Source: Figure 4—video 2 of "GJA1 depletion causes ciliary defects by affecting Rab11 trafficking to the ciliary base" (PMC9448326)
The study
The authors reduce or disturb GJA1 in Xenopus laevis embryos and human RPE1 cells and examine cilia. In Xenopus, motile cilia of the gastrocoel roof plate take part in setting left-right asymmetry, so the authors also look at the placement of the heart at later stages.

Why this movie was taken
It shows the beating heart of a living embryo injected with a translation-blocking GJA1 antisense morpholino (a morphant). For these experiments the morpholino was put into the two dorsal-vegetal cells at the four-cell stage, to target the gastrocoel roof plate. A companion movie (video 1) shows a wild-type embryo. This is a single-panel colour view without a stated fluorescent marker; the paper describes heart placement in ventral view, but the orientation of this movie is not stated separately. No clock, scale bar or labels are visible in the first and last frames; frame interval, playback speed and exact stage are not given.

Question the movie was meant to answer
How does the heart beat, and how are its parts arranged from left to right, in an embryo that received the GJA1 morpholino?

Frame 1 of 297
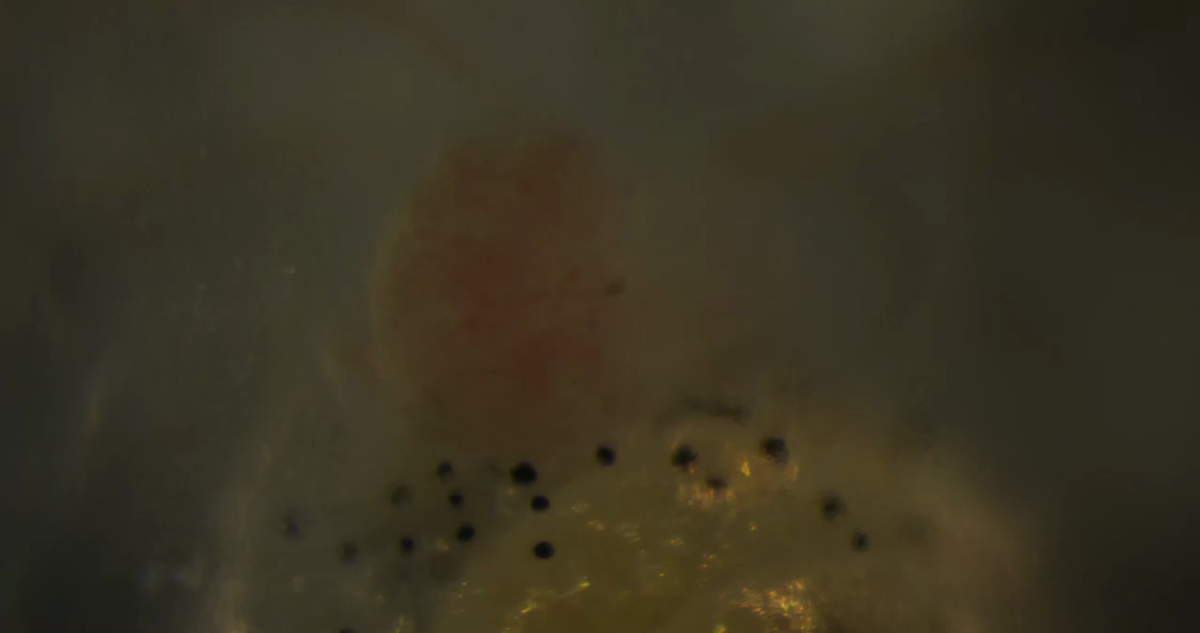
The heart of a living GJA1-morphant Xenopus tadpole lies just in front of the yolky gut, its blood visible through the transparent body wall by haemoglobin's natural absorption. A mature tadpole heart passes blood from the sinus venosus through the atria into a single ventricle and out by the outflow tract. Pacemaker cells start each beat, and gap junctions spread the excitation between cardiomyocytes, so the chambers contract in sequence.

The heart's asymmetry is set much earlier. In Xenopus, cilia of the gastrocoel roof plate drive leftward flow that permits Nodal and Pitx2 expression on the left, which directs looping of the heart tube. The morpholino was targeted to that ciliated tissue, so the main test is whether looping took its normal direction; a beating defect would be a separate effect.

At this instant one large, rounded chamber, probably the ventricle, holds much blood and bulges to one side of the gut's midline, suggesting a filled or filling phase. Fainter blood-tinted tissue beside it could be atrium or outflow tract. Melanophores and reflective pigment cells dot the abdominal covering and offer fixed landmarks. One still cannot show rhythm, and without a confirmed viewing orientation, the chamber's offset cannot yet be called normal or reversed.

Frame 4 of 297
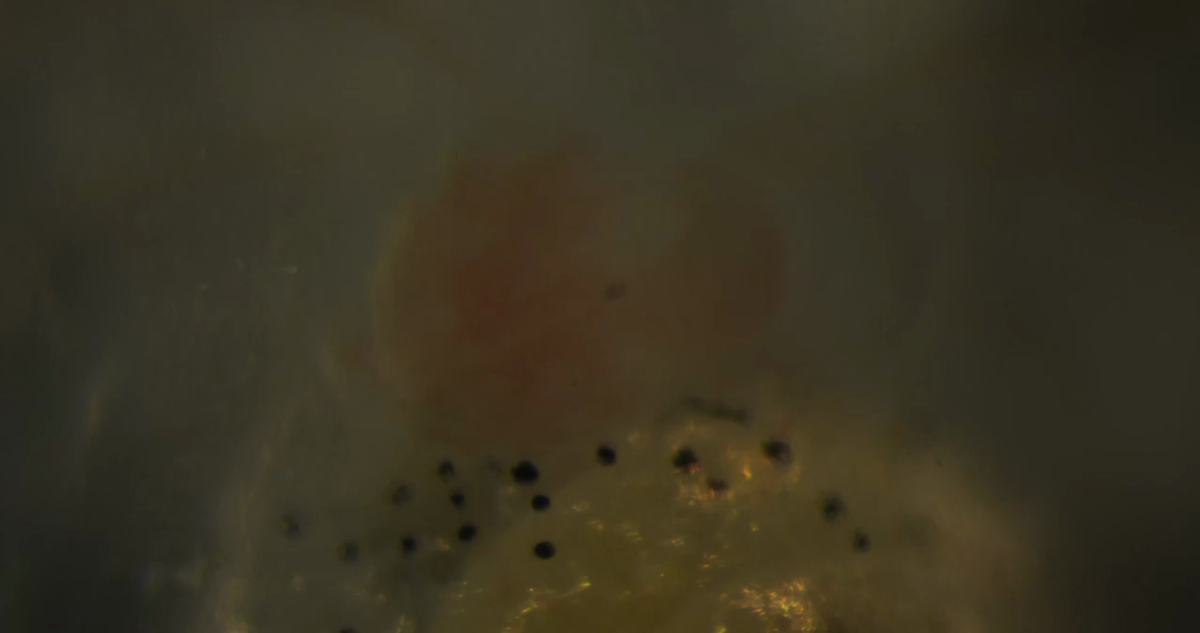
The heart has moved into a new phase of its beat: blood now fills a second, rounded compartment across the gut's midline from the large chamber. This compartment was almost free of blood colour at frame 1 and about half-way to its fullest by frame 3; each real image is shown for three frames, so the stillness after it filled is no pause in the heart. The large chamber drew in at its front edge but lost almost none of its blood colour, while the melanophores barely shifted, so this is heart motion and not the animal moving.

The simplest reading is early ejection: ventricular muscle, depolarised through its gap junctions, starts to shorten and pushes blood into the elastic outflow tract, which distends. An atrium refilling from the veins could look similar, and the order of filling and emptying through the beat is needed to separate the two.

The heart therefore has at least two blood-holding parts lying side by side. Their left-right arrangement is now readable, but whether it is reversed still depends on the viewing orientation.

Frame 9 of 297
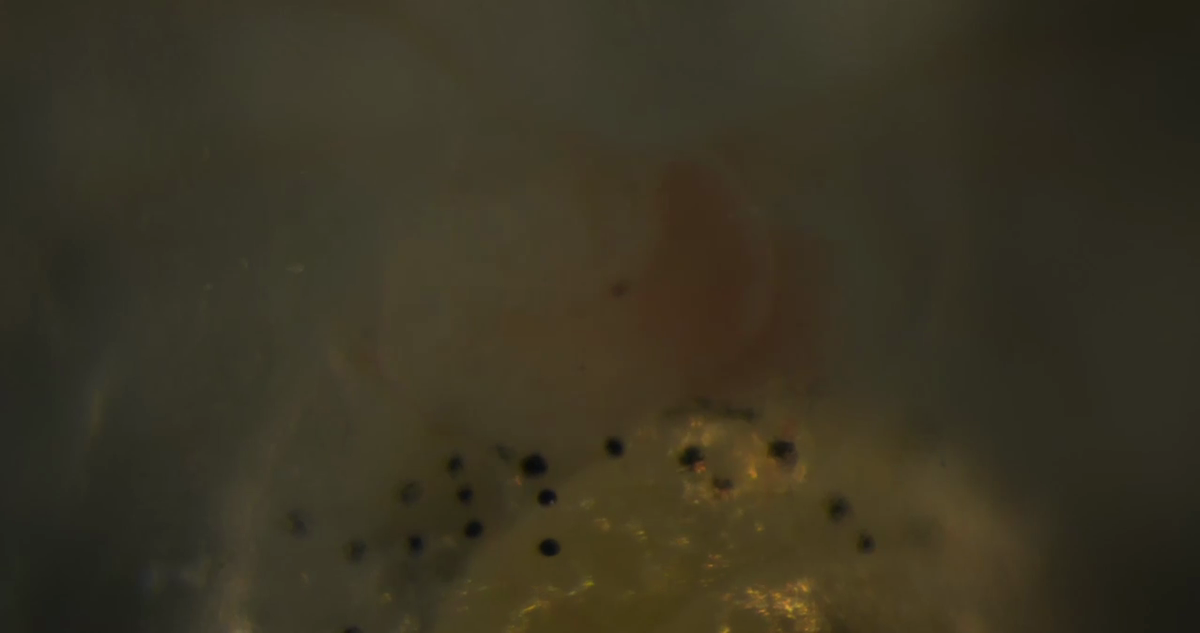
The large chamber has now ejected nearly all its blood, which supports calling it the ventricle in systole. It clears unevenly: the part toward the head and midline pales first, blood lingers at the rear, and by the end only a faint tint remains. Its cardiomyocytes are probably shortening together and squeezing blood from the spaces between their muscle ridges. The strong emptying shows that contraction in this morphant is effective, though not that conduction is normal.

Across the midline, the blood-holding region has enlarged and darkened, with a curved, paler boundary dividing it. The part nearer the midline tapers toward the head and is full by frame 6, while the ventricle is still half-emptied, as an outflow tract receiving the ejected blood would be. The broader, outer part lags and is still darkening at frame 9, so it could be an atrium, which normally refills from the veins during ventricular systole.

As the ventricle empties, the pigmented wall over the gut slides by 3–4% of the ventricle's width toward the opposite side and the head, while the flank stays still. The heart is therefore probably tugging on its neighbouring wall.

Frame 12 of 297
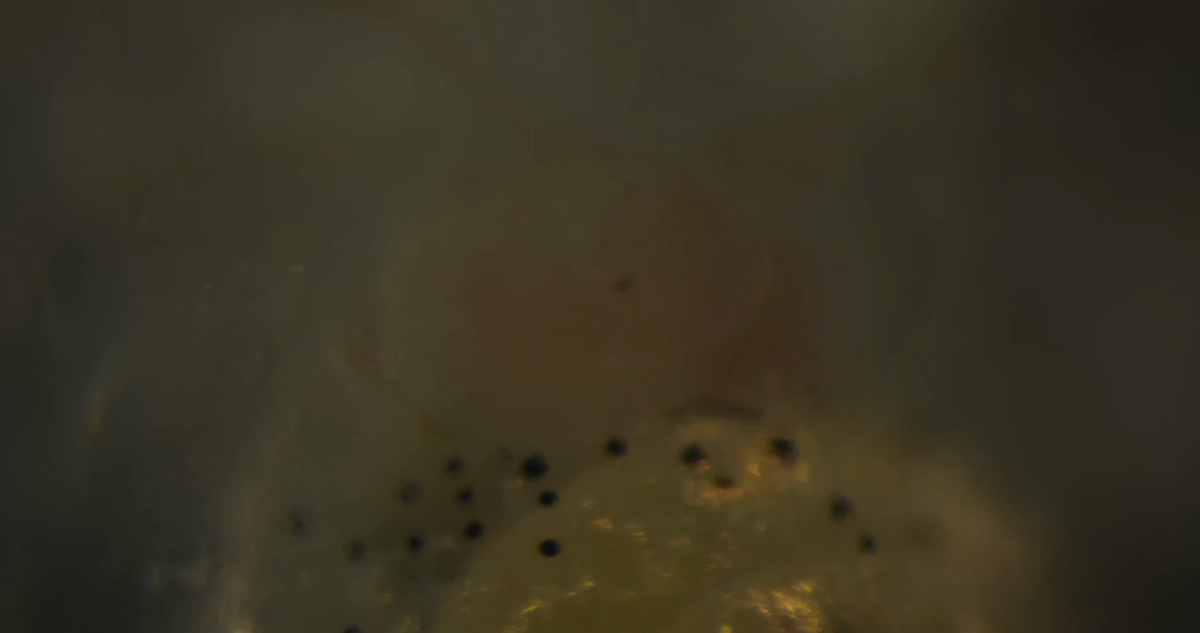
The ventricle has begun to relax and refill, so the heart has passed from systole into diastole. Between one real image and the next, the ventricle's blood colour recovers about a quarter of what it lost. The returning blood shows mainly in its rear and central part, while its outer rim stays pale, as expected of muscular wall around a filling lumen.

Across the midline, the tapered part lost roughly a third of the blood colour it had gained, most clearly at its head end, whereas the outer part hardly paled and kept its blood near the gut. Early loss from the tapered part fits an elastic outflow tract draining toward the arches as the ventricle relaxes. The outer part still being full fits an atrium with most of its blood yet to deliver; the first blood reaching the ventricle may already come from it, replenished from the veins.

The arched pigmented tissue at the heart-gut border changed shape while nearby melanophores barely moved, probably because the heart pulls or presses on it. Chambers alternate here despite the morpholino; left-right placement remains unresolved.

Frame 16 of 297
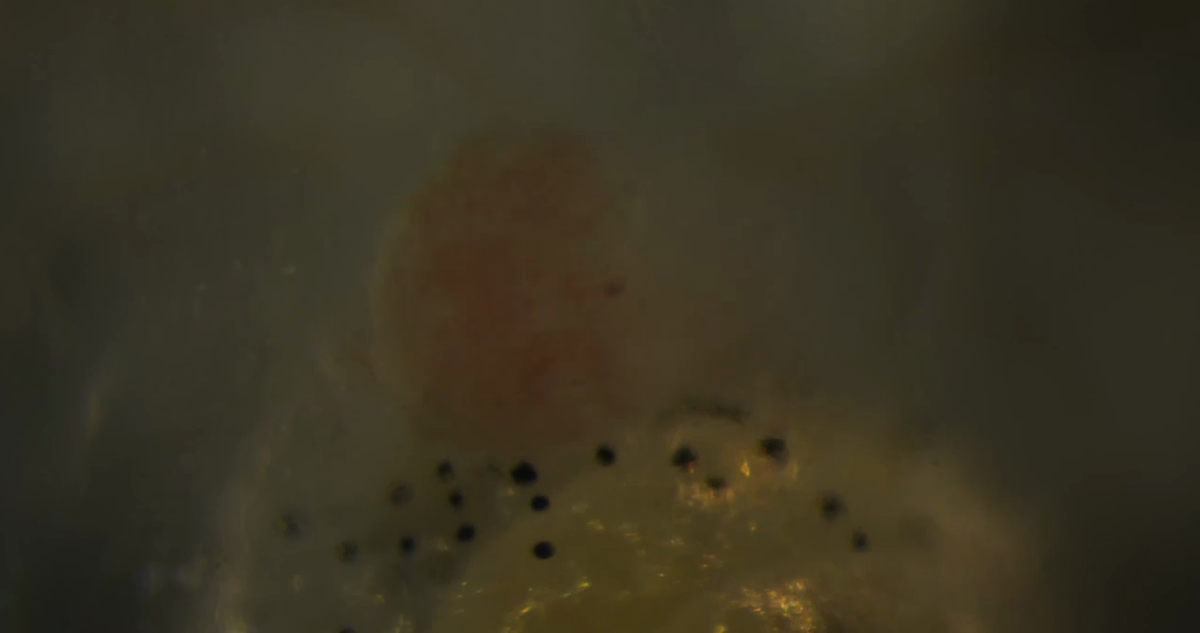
The ventricle has finished filling and reached end-diastole, completing one full beat since the first frame. About three quarters of its blood colour returned between two neighbouring images. Only five distinct images cover a beat, so this filling was rapid but its exact duration is not resolved. Blood now reaches close to the thin, pale outer wall in a patchy pattern, probably because it lies in spaces between muscular trabeculae. The pigmented wall over the gut has returned to where it was at the first frame.

Across the midline, both the tapered and the outer part have lost nearly all blood colour, leaving only a faint tint beside the gut. The outer part emptying as the ventricle surges full strengthens its reading as an atrium, probably contracting to top up the ventricle; the tapered part is more likely outflow tract draining toward the arches. This is consistent with orderly atrium-to-ventricle conduction in this morphant.

In the wild-type movie, framed with the head the same way, the large chamber lies on the opposite side of the midline and the pulsing outflow bulge on the other. This morphant's layout is therefore mirror-image to that embryo. If both views are ventral and unmirrored, its ventricle lies on the animal's right.

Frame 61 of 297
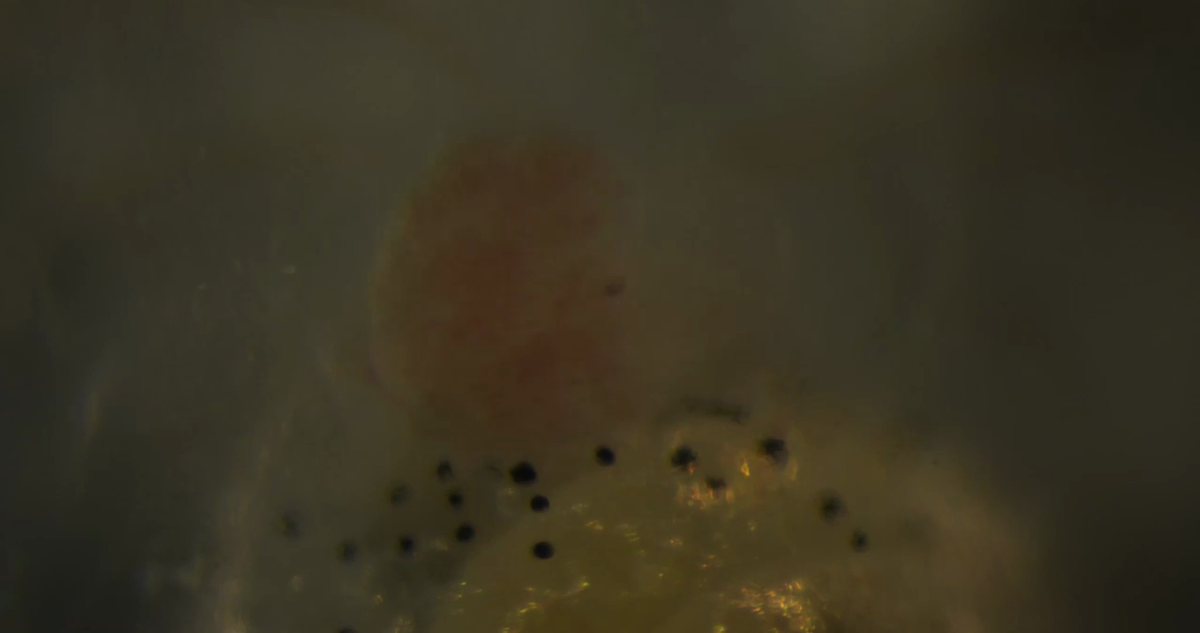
The heart is repeating the same beat at a steady pace. It has completed three more cycles and is again at end-diastole, with the ventricle full and the opposite compartments nearly clear. This phase recurs every 15 frames, as in the first beat, with no dropped beat, so pacemaking is regular over this stretch. The blood colour of the full ventricle also stays within about 2% from beat to beat, so filling is equally steady.

The order within the beat also holds. Blood appears across the midline while the ventricle is still full; the ventricle then empties from its head and midline side, and refills as the tapered part pales first and the outer part lasts longest near the gut. This fits orderly conduction, perhaps because cardiac muscle was little targeted or other connexins suffice.

The ventricle keeps its side through every phase, so its offset is a lasting product of looping. That side is opposite to the large chamber's side in the wild-type embryo filmed the same way up.

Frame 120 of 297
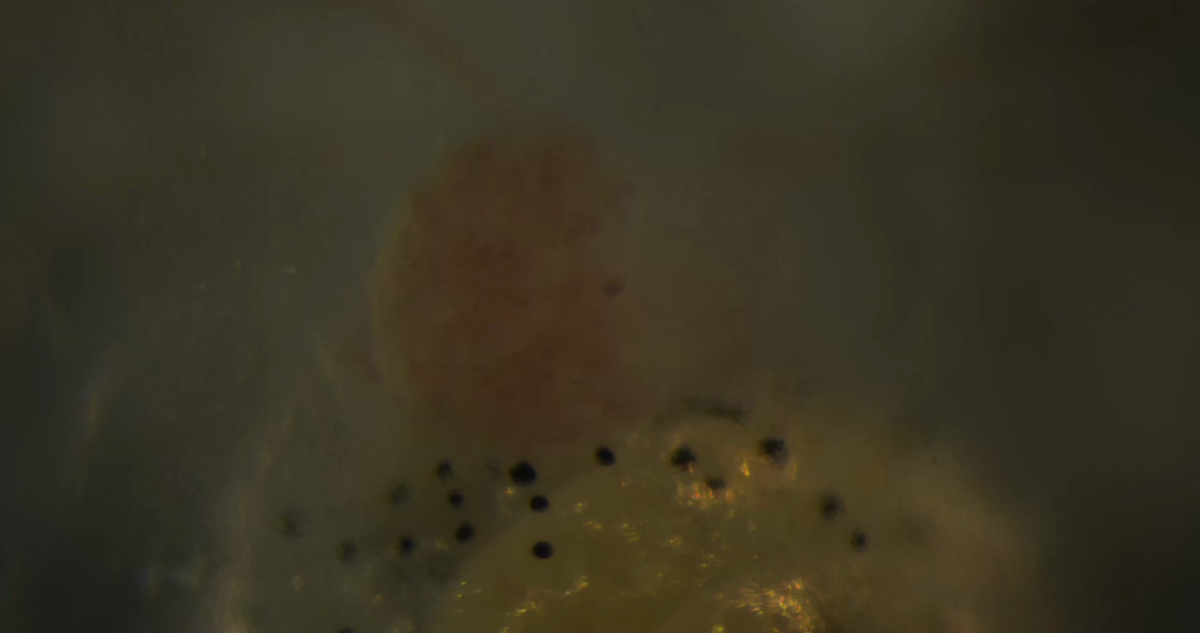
The heart has kept its rhythm and its layout. It is again at end-diastole, with a full, trabecula-patterned ventricle and nearly blood-free compartments across the midline. Four beats at the earlier pace account for this return, with a full ventricle every 15 frames in between. The ventricle has not enlarged, weakened or changed sides: its blood-filled area is the same as at frame 61 to within about 2%, so nothing suggests progressive failure.

Within this last beat, the ventricle stayed nearly full for two successive images, cleared over the next two while blood collected opposite, and refilled over the last two. As it refilled the melanophores blurred and slid back, and the arched pigmented tissue flattened, probably because rapid filling jolted the body wall. Such a fast transfer fits coordinated atrial contraction into a relaxed ventricle, though five images per beat are too few to time it.

The late blood at the rear stays continuous with the opposite compartment, so part may be atrium or sinus venosus seen through the emptied ventricle. The layout remains the mirror image of the wild-type embryo's.

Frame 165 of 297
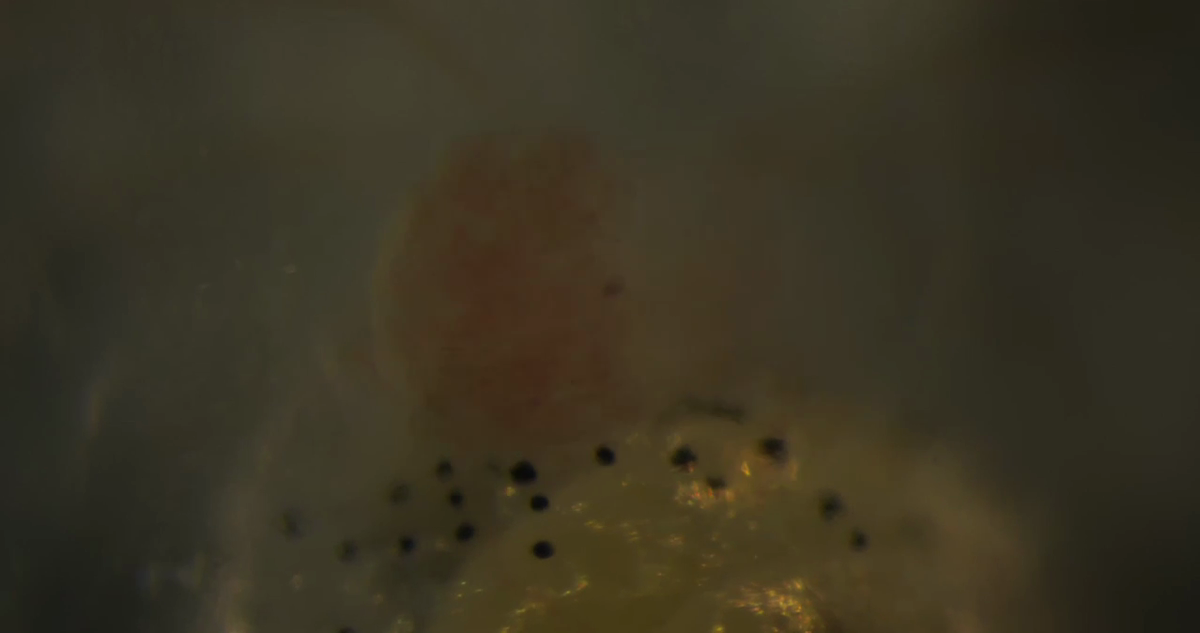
The heart has kept its pace, force and layout, and is at end-diastole or just starting to eject. The 45-frame gap equals three beats of about 15 frames, so pacemaking remains regular. The ventricle is as large and full as before. The faint tint across the midline lies mostly in the tapered part and no longer near the gut, so it is probably the first blood pushed into the outflow, although a remnant of the previous beat cannot be excluded.

The filling order in this beat helps separate the opposite compartments. The tapered part fills first, while the ventricle is still mostly full, and the outer part becomes distinct an image later. As the ventricle finishes emptying, the tapered part pales at its head end while the outer part stays dark near the gut until the refilling surge. This strengthens the reading of the tapered part as outflow tract receiving ejected blood and the outer part as atrium refilling from the veins, although overlap in depth could blur the distinction.

The ventricle and presumed atrium keep opposite sides, a fixed arrangement inherited from looping and opposite to the wild-type embryo's.

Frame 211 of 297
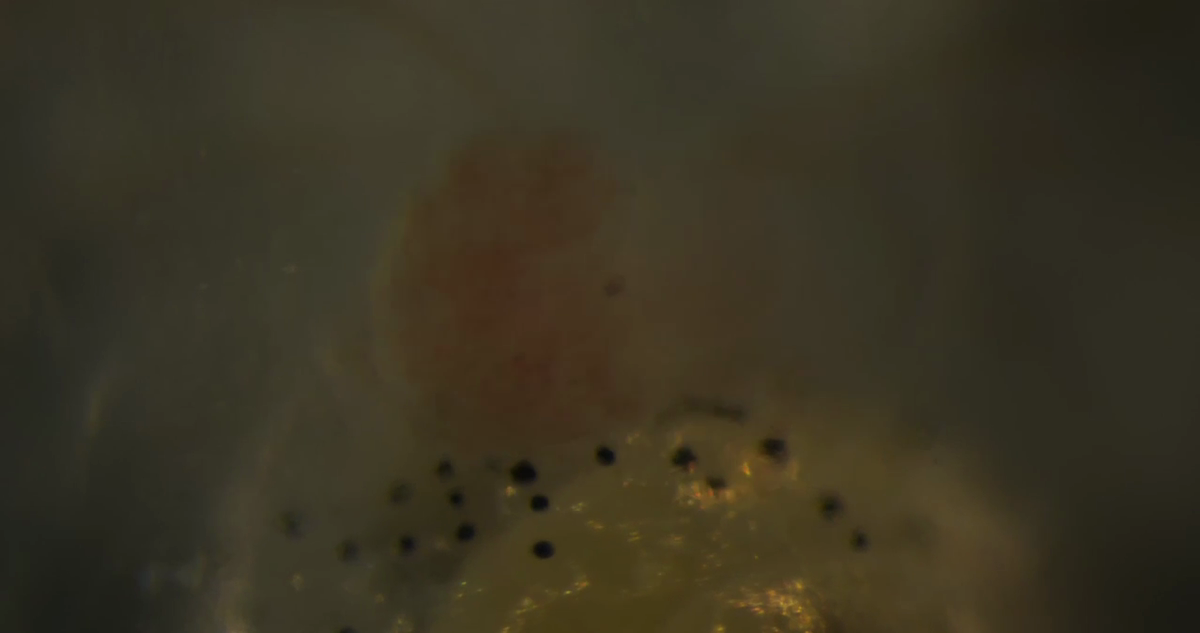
The heart keeps its rhythm, force and layout, and is again at end-diastole. The 46 frames since the last note fit three beats of about 15 frames, so pacemaking shows no detectable slowing. The ventricle refills to about the same size, with the same patchy, probably trabecular blood pattern.

The beat also keeps its order. As systole starts, the ventricle draws in at its head and midline side, and the tapered compartment opposite fills while much blood remains in the ventricle. The ventricle then clears almost completely, the outer part stays dark near the gut, and both fade as the ventricle refills. A pale gap, possibly contracted wall, separates ventricle from tapered part at the head end, while blood appears continuous nearer the gut. That continuity could be the ventricle-outflow junction, the atrioventricular opening or overlapping chambers, so the outflow label remains provisional.

The repeatable sequence makes a gross conduction failure unlikely in this morphant, though it cannot show whether GJA1 was depleted in the heart muscle. The ventricle's side remains fixed, and it is the side opposite to the wild-type embryo's.

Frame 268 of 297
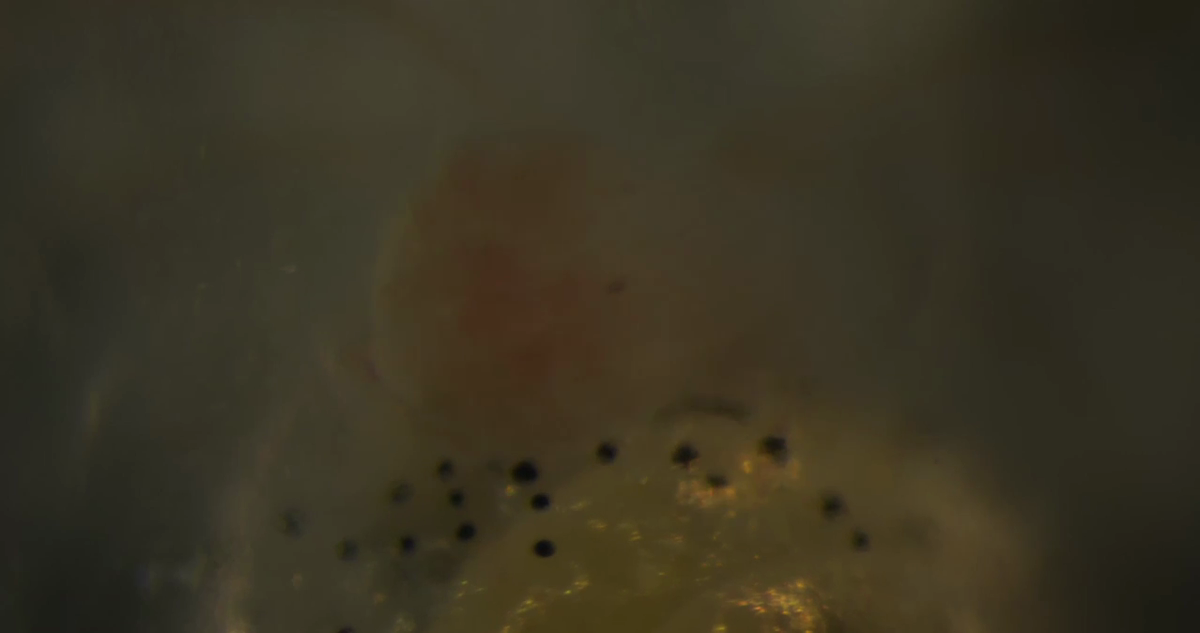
The heart is still beating at the same pace and is now late in diastole, with the ventricle not quite full. Its central cavity holds blood, but the rim and the rear edge toward the midline are paler than at the last note, and some blood remains across the midline near the gut. Being one image short of end-diastole after 57 frames fits nearly four beats of 15, so this difference is one of phase and does not mean weaker filling.

In the latest beat the ventricle has nearly emptied within two image steps, is still nearly empty in the next image, and then regains most of its blood in a single step. The tapered part is almost full while the ventricle still holds much blood, and its head end begins to pale while the outer part stays dark, again favouring outflow tract and atrium respectively. The arched pigmented tissue smooths during the surge, as before, so it probably yields to filling.

Rhythm, emptying and chamber sides have held since the last note: this morphant's arrangement is stable, and it mirrors that of the wild-type embryo filmed the same way up.

